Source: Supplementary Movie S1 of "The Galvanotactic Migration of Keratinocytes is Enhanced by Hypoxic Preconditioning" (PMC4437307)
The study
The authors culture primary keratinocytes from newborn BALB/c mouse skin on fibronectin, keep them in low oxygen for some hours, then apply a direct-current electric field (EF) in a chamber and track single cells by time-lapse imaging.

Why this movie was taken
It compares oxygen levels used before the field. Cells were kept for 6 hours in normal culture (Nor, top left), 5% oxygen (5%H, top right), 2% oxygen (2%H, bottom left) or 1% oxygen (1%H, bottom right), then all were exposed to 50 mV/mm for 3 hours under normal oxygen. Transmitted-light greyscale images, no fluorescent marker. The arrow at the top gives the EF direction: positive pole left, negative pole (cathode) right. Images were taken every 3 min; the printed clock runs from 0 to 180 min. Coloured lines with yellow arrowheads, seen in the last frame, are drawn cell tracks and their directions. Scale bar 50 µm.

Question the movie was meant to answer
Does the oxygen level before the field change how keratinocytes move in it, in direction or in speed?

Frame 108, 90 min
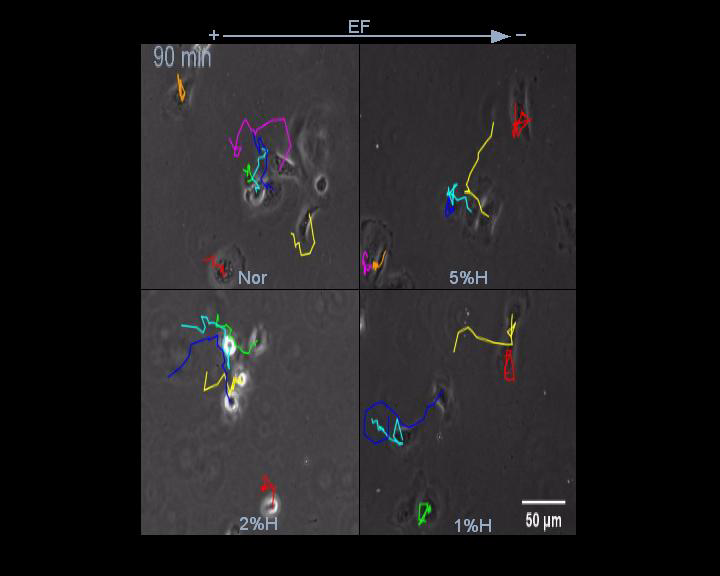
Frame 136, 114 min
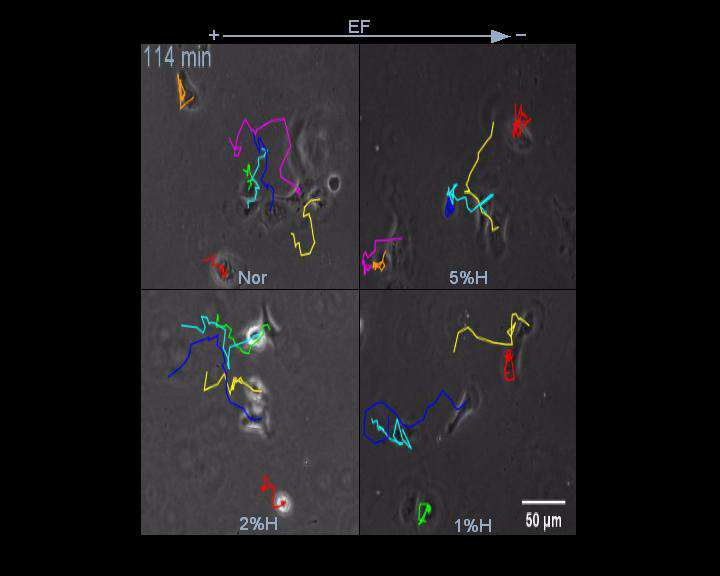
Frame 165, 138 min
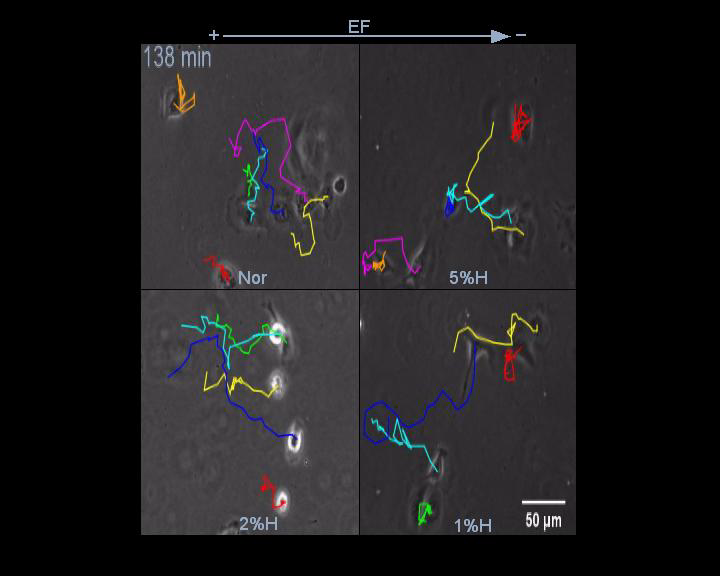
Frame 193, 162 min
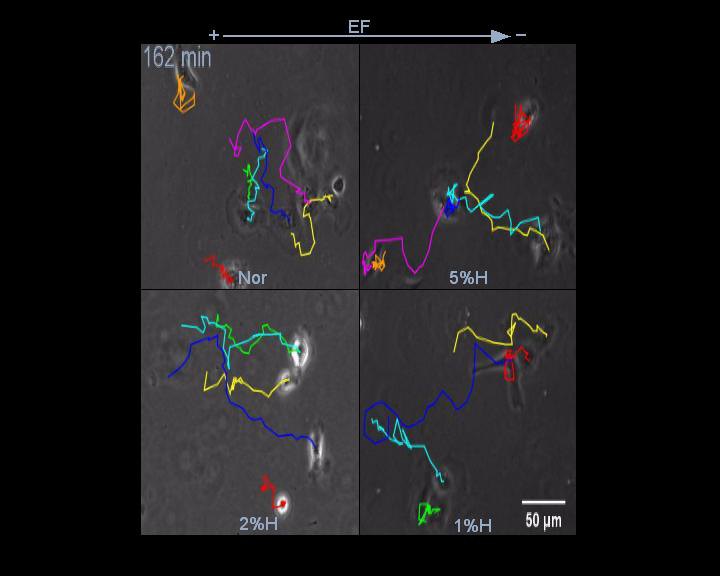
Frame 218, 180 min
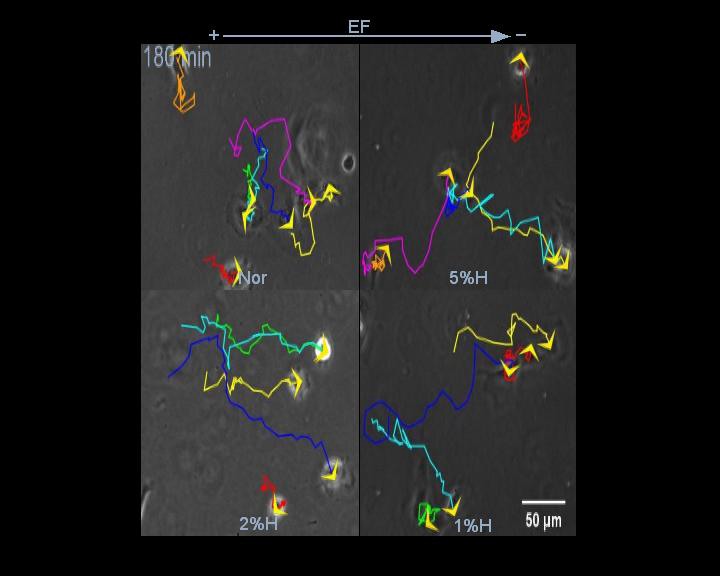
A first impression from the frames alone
A rounded 2% keratinocyte rides with a spread neighbour, then the two become one compact body that keeps moving. Frames: from about 90-99 min one bright, rounded cell sits against the rear side of a spread neighbour, and both advance cathodally together. The spread cell shrinks to a crescent by about 153 min. From about 165 min one bright ring-like body remains, and it continues cathodally. Knowledge: epithelial cells can enter one another (entosis), stack or fuse. Inference: the rounded cell may have been towed or carried, and the pair may be a cell-in-cell structure or a stack that still follows the field. I know of no standard account of a cell-in-cell pair showing galvanotaxis. The final track of at least one cell would then be passive.

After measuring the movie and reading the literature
Two skin cells merge into one moving outline
In one pair of cells in one movie, a rounded skin cell sticks to the rear of a flat neighbour, the two come to lie within one compact outline, and that outline keeps moving towards the negative pole for the last 15 minutes; the film cannot show whether they are stacked, side by side, or one inside the other.

This is one pair in one movie, and the tests that would name the structure (nuclear dye, two membrane colours, z-stacks) cannot be run on it. What can be seen is as follows.

In the 2% oxygen panel a clump of four keratinocytes comes apart. At 90 min the cyan-track cell is a bright rounded body and the green-track cell is spread ahead of it, towards the cathode. They touch by 93-96 min. For about 50 min the rounded cell sits on the rear of the spread one, which trails a long fibre. Between 147 and 153 min the fibre disappears, the green cell contracts and the pair steps forward. At 156-162 min the green cell is a second contour; from 165 to 180 min there is one ring with a faint skirt. The reader's observation holds.

The ring measured 231 px before contact and 344-387 px at 165-177 min, against 166-268 px for other rounded cells; at 180 min it was 297 px, near the single-cell range. Summed contrast was level to 171 min and then fell by 18% from 168 to 180 min. A shouldered wall hints at two contours, but a single cell showed one too. A rounded neighbour stayed at x 279-285 or closer while the pair advanced, so drift does not explain it; that neighbour had moved earlier, so rounding does not forbid motion.

I favour ordinary overlap or stacking, with a partner still gripping the substrate. The same panel gives a precedent: at 72-84 min the cyan and blue tracks share one bright body, yet at 90 min there are two rings. Cell-in-cell is not excluded, but no vacuole or second nucleus is visible, only 15 min follow closure, and published entosis in attached cells takes hours and begins with a flat host. Loss of one cell beneath the yellow neighbour is also possible. Towing is plausible from 96 to 153 min, but untested, and the rounded cell closed the first gap itself.

None of four other movies showed a merger, two of them barely sampled. The passages of the source paper that I read do not mention contacts or overlaps. Figure 2C pools tracks; whether this body counts twice is only a suspicion resting on an assumed scale.

Rear contact in electrotaxis and rounded cells entering attached neighbours are published. What remains new is a single, unresolved example, of modest interest.

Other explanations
1. Side-by-side doublet rounded up and seen as one ring because of saturation and low resolution, about 18%. For: saturated wall. Against: one central hole, not bilobed.
2. Cell-in-cell (entosis or engulfment), about 10%. For: rounded cell, crescent partner, single outline, area rise. Against: no vacuole or two nuclei seen, only 15 min after closure, an earlier overlap in the panel came apart, shouldered wall also in a single cell; in published entosis of attached cells the host is flat with lamellae at stages I-II, whereas here the final body is compact with a thin skirt.
3. One cell left or was lost to view, for example under the yellow cell, about 10%. For: the crescent's tail reaches towards the yellow cell at 153-162 min, a dark appendage on the yellow cell at 165 min, ring and contrast falling by 180 min. Against: ring larger than before contact, summed contrast level to 171 min, no extra body.
4. Fusion or death of one cell, about 2%: no test possible.
5. Drift, flow or splice: rejected (stationary red neighbour, regular frame steps).

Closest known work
Nearest: PMC12044391 (opened, passages): contacts of human corneal epithelial cells in electrotaxis; a faster cell meets the rear of a slower one. Same: rear contact in a field. Differs: in-plane contacts from masks; no merging or stacking in the passages read.
PMC5624876 (opened, passages): entosis stages in attached A431 and MCF7 cells. Same: rounded cell within a partner. Differs: tumour lines, no field, proved by microscopy, stages last hours.
PMC5505699 (opened, passages): mitotic cells enter attached neighbours. Differs: Cdc42-depleted or cancer lines, no field.
PMC6695441 (opened, passages): normal tissue cells engulf others, mostly dead. Differs: no migration; live-live rate 0.3% in the endothelial example.
PMC10349865 (abstract only): keratinocyte-fibroblast electrotaxis.
Left as new: at most one example of a touching keratinocyte pair becoming one outline while moving in a field.

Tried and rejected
Background registration for drift was contaminated by overlays, and the debris search gave search-window edge hits; both discarded in favour of the stationary red neighbour. Red body-extent figures were contaminated by the printed label, so not used. Volume from ring area rejected because rounding and saturation alter it. Two nuclei and a vacuole were sought at two contrast settings and not resolved. Wall shoulder as proof of an inner boundary rejected, because one single cell has it. Steady galvanotaxis as the cause of the 147-153 min step rejected in favour of tail release, on timing only.

